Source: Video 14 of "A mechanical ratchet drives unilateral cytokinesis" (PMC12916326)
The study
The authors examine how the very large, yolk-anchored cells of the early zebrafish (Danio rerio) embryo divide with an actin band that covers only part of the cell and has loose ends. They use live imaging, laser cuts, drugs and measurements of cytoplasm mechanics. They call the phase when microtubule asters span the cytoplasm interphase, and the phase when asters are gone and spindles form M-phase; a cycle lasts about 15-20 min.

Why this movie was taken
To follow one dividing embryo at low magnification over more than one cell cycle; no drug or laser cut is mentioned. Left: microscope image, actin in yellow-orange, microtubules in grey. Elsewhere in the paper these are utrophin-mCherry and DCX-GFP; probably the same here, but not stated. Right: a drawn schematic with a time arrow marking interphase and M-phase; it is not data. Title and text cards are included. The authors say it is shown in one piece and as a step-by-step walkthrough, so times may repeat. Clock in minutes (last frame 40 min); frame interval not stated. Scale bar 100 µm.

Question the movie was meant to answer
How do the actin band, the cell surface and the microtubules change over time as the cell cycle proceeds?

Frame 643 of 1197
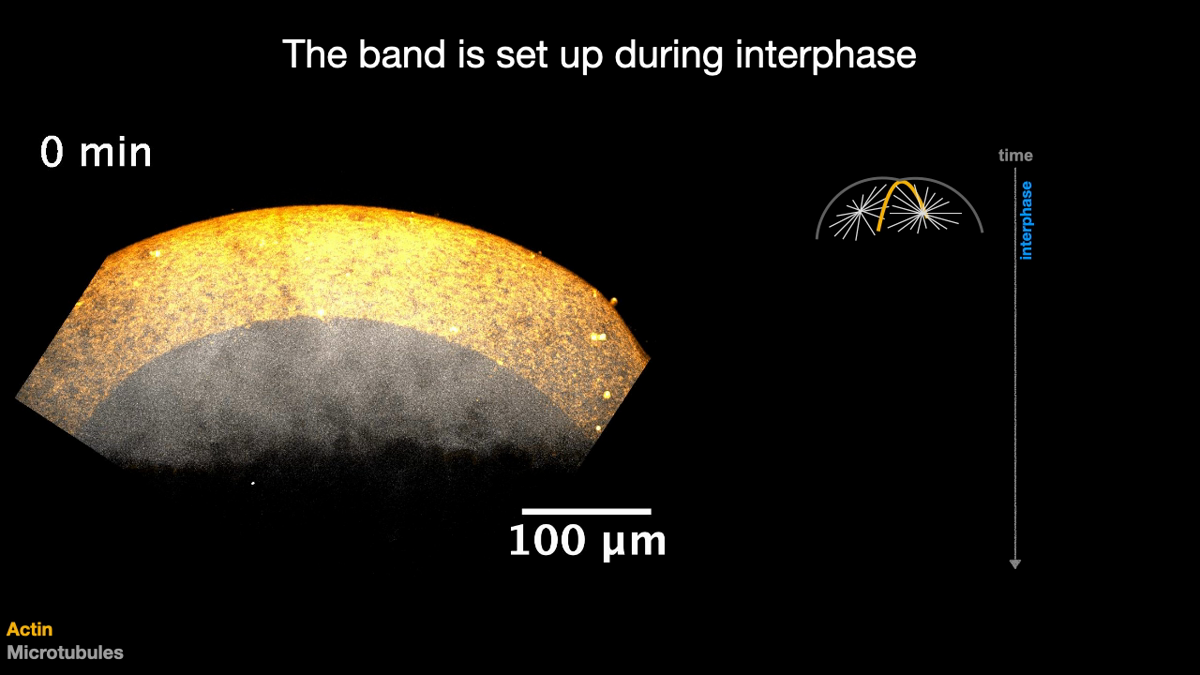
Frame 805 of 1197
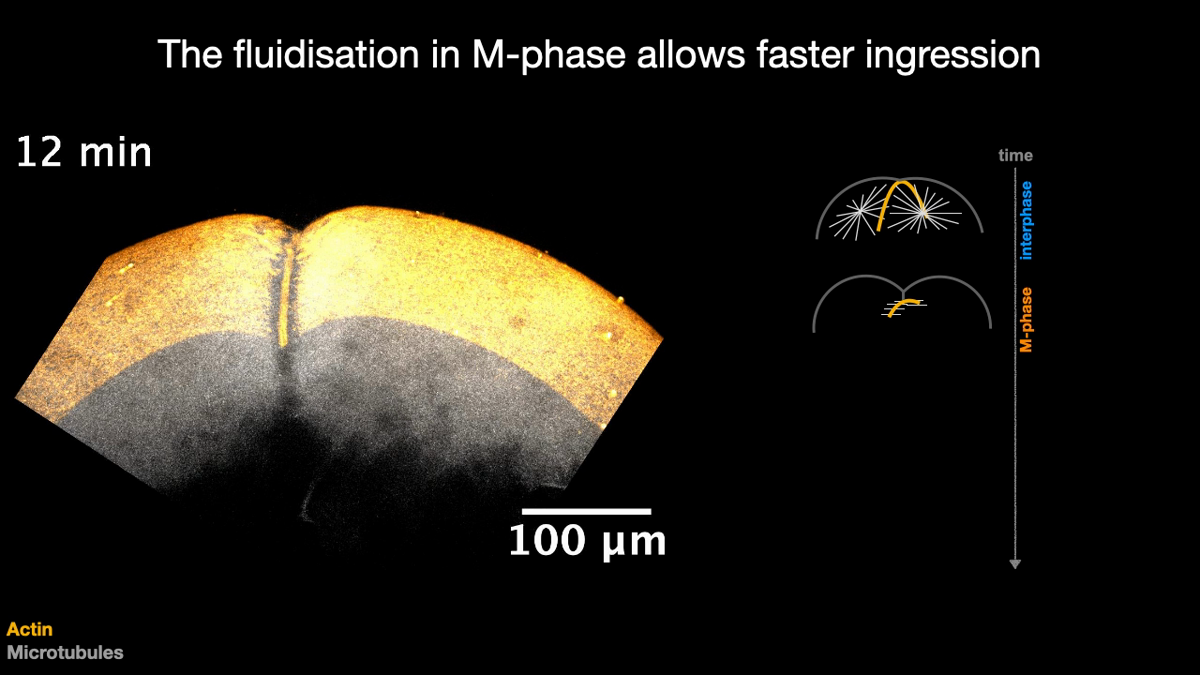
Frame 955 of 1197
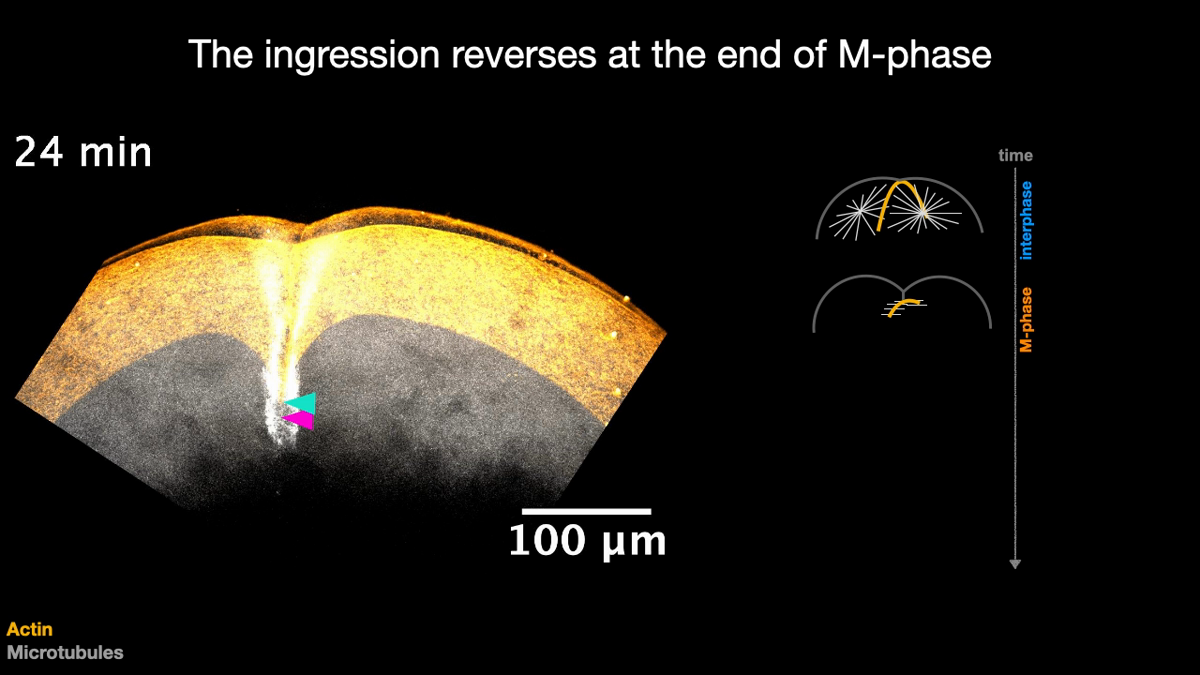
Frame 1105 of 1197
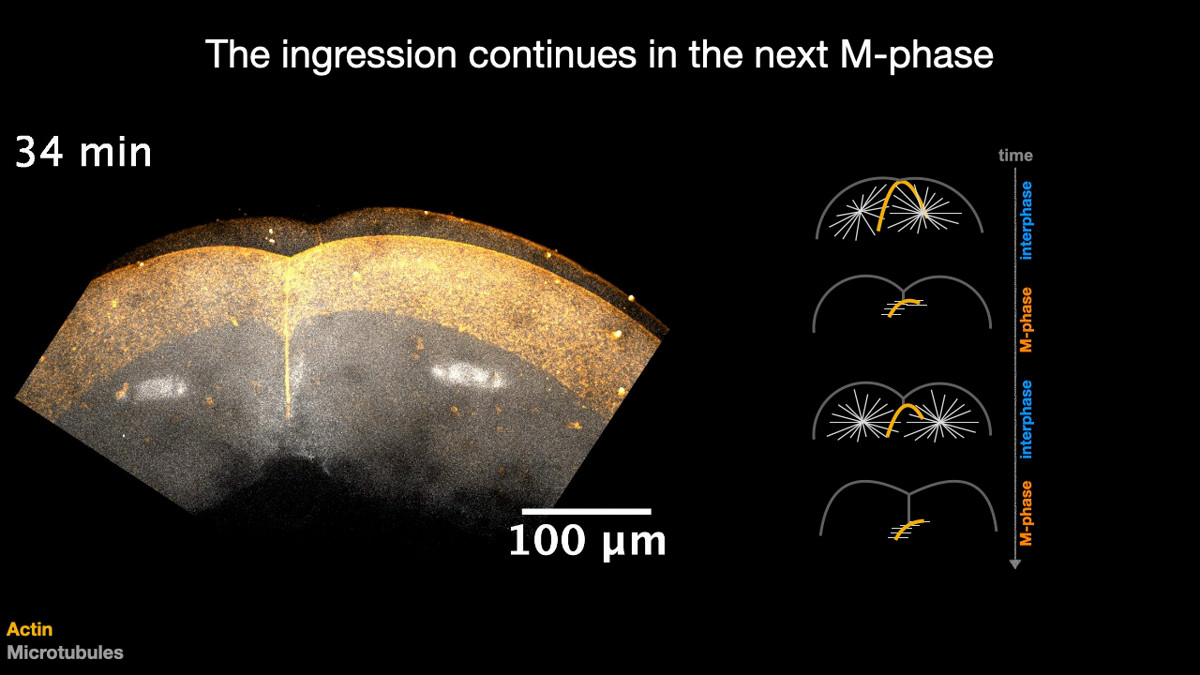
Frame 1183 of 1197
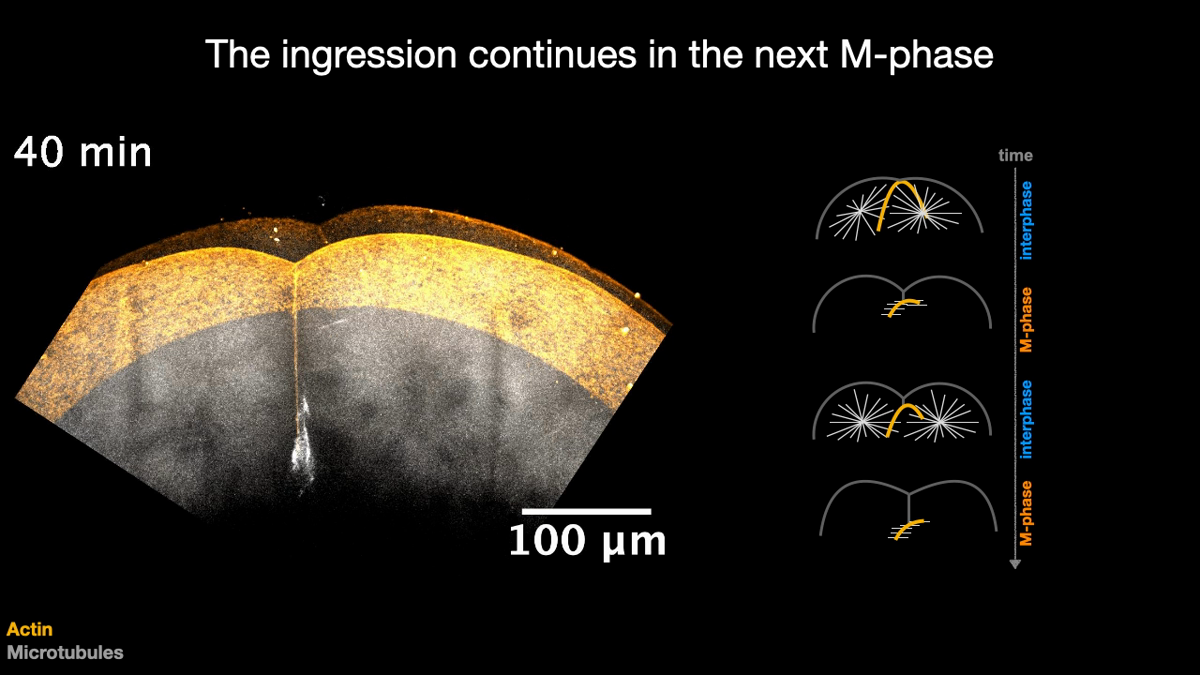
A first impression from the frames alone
Small actin clumps appear throughout the cytoplasm in each M-phase and vanish afterwards. Small compact or curved actin clumps are scattered through the cytoplasm at about 14-20 min and again at about 32-37 min. They are essentially absent in the interphases between and after. The background covers only the furrow band and does not explain this second, cell-cycle-timed actin population. They could be actin shells or comets on yolk granules or vesicles, or actin released when asters disassemble. They could also soften or stir the M-phase cytoplasm, which would bear on the fluidisation the authors propose. The recurrence is seen; identity and role are inference.

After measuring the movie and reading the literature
Actin clumps come and go with mitosis
In early zebrafish embryos, small actin clumps about 5 µm across appear deep in the cytoplasm as each spindle forms and vanish minutes later; in the one embryo whose microtubule asters were removed early with a drug, the clumps still came about seven minutes later rather than at once.

What is missing comes first. No granule marker, nucleator inhibition or deep view of interphase arrest was available, and the only microtubule-removal test is one embryo with residual furrow microtubules. Cause and function are therefore untested.

The clumps themselves are real. With the microtubule signal subtracted and one threshold in fixed areas, the right-hand cell of Video S14 goes from 0-2 clumps in interphase to 15-19 at about 14-18 min, to zero between about 20 and 31 min, to 8-13 at about 32-37 min, and to zero again. The left cell follows. The timing survives three thresholds and follows the spindle signal, although clumps disappear before that signal has gone. Fixed bright spots, saturation and an inverted detector do not point to a display artefact.

They recur in a second embryo, Video S13. The authors' own light-sheet panel, Supplementary Fig. S1a, also shows them at 14 and 19 min but not at 5-9 min, in a single optical plane (judged by eye). Neither its legend nor the text I read mentions them.

S13 speaks to cause. Light-triggered depolymerisation thins the asters within minutes, yet counts stay at 1-2 until 6.3 min. They then climb to 41-56 from about 10 to 16 min and return to 1 by 18.9 min, with no asters regrown. Clumps made simply from collapsing asters should have come sooner. The counter-evidence is that a microtubule array at the furrow persists until about 7 min and falls just as clumps rise, so a trigger from final microtubule loss survives. Clumps are also present at the start of S13 while young asters are growing, so they are not confined to the authors' strict M-phase.

Surface actin dims as clumps appear. The authors already report this cortical drop; what they do not discuss is the deep population that accompanies it. Whether actin moves from cortex to interior is unknown.

Actin shells or comets on yolk granules or vesicles are my best guess. The nearest paper opened describes such comets in zebrafish oocytes and says fertilised eggs have them too. What may be new is cycling in cleavage blastomeres and delayed onset after aster removal. The suggested softening of cytoplasm has no support here; nocodazole and taxol bead data point to microtubules. I score it as a new case of a known kind.

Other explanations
1. Actin released when microtubules break down, 20%. For: S14 onset follows aster loss; in S13 onset coincides with loss of the residual furrow array. Against: about 6 min delay after the main asters go, and disappearance without regrowth, in 1 embryo.
2. Hidden by aster glow or display scaling, 3%. Against: red minus blue, fixed spots, equal timing at three thresholds, and the single-plane figure.
3. Clumps moving into view as cells round up, 5%. Against: both S14 cells together, two cycles, and appearance in a single plane that already showed deep cytoplasm.
4. Permanent utrophin aggregates or debris, 3%. Against: reversible; a permanent bright spot in S13 behaves differently.
5. Germ-plasm or nuclear actin, 7%. Against: scattered through the cytoplasm; published nuclear patches are at chromosomes and gone by metaphase.
Percentages are judgement, not computed.

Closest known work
Nearest opened: PMC10284390 (passages). Utrophin-labelled comet-like structures on granules near the blastodisc in zebrafish oocytes in meiosis I and II; it states that fertilised eggs have comets on yolk granules, citing Shamipour 2019 (Cell), which I could not open. Same: species, F-actin probe family, granule-associated actin. Left as possibly new: on-off cycling in cleavage-stage blastomeres, and delayed onset after microtubule removal (1 embryo).
PMC10214854 (passages): nuclear actin patches at chromosomes after envelope breakdown; differs in place and duration.
PMC13640693 (passages): bulk F-actin gel in frog extract and medaka; no M-phase clumps in passages read.
PMC11076292 (abstract only): metaphase actin comet tails on mitochondria in cells; same timing, other system.
PMC3630083 (abstract only): germ-plasm particles and microfilaments.

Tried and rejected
A check failed on an import. The automatic mask in a check excluded cytoplasm in M-phase and missed visible clumps; its clump counts are discarded. The noise-scaled counter in a check is not trusted: S1 changes layout, the S5 threshold falls with noise (6-7 to 13-19 counts), and S6/S8 give no usable negative. Granule exclusion in the grey channel gave opposite signs in two movies. Literature searches found no direct match.

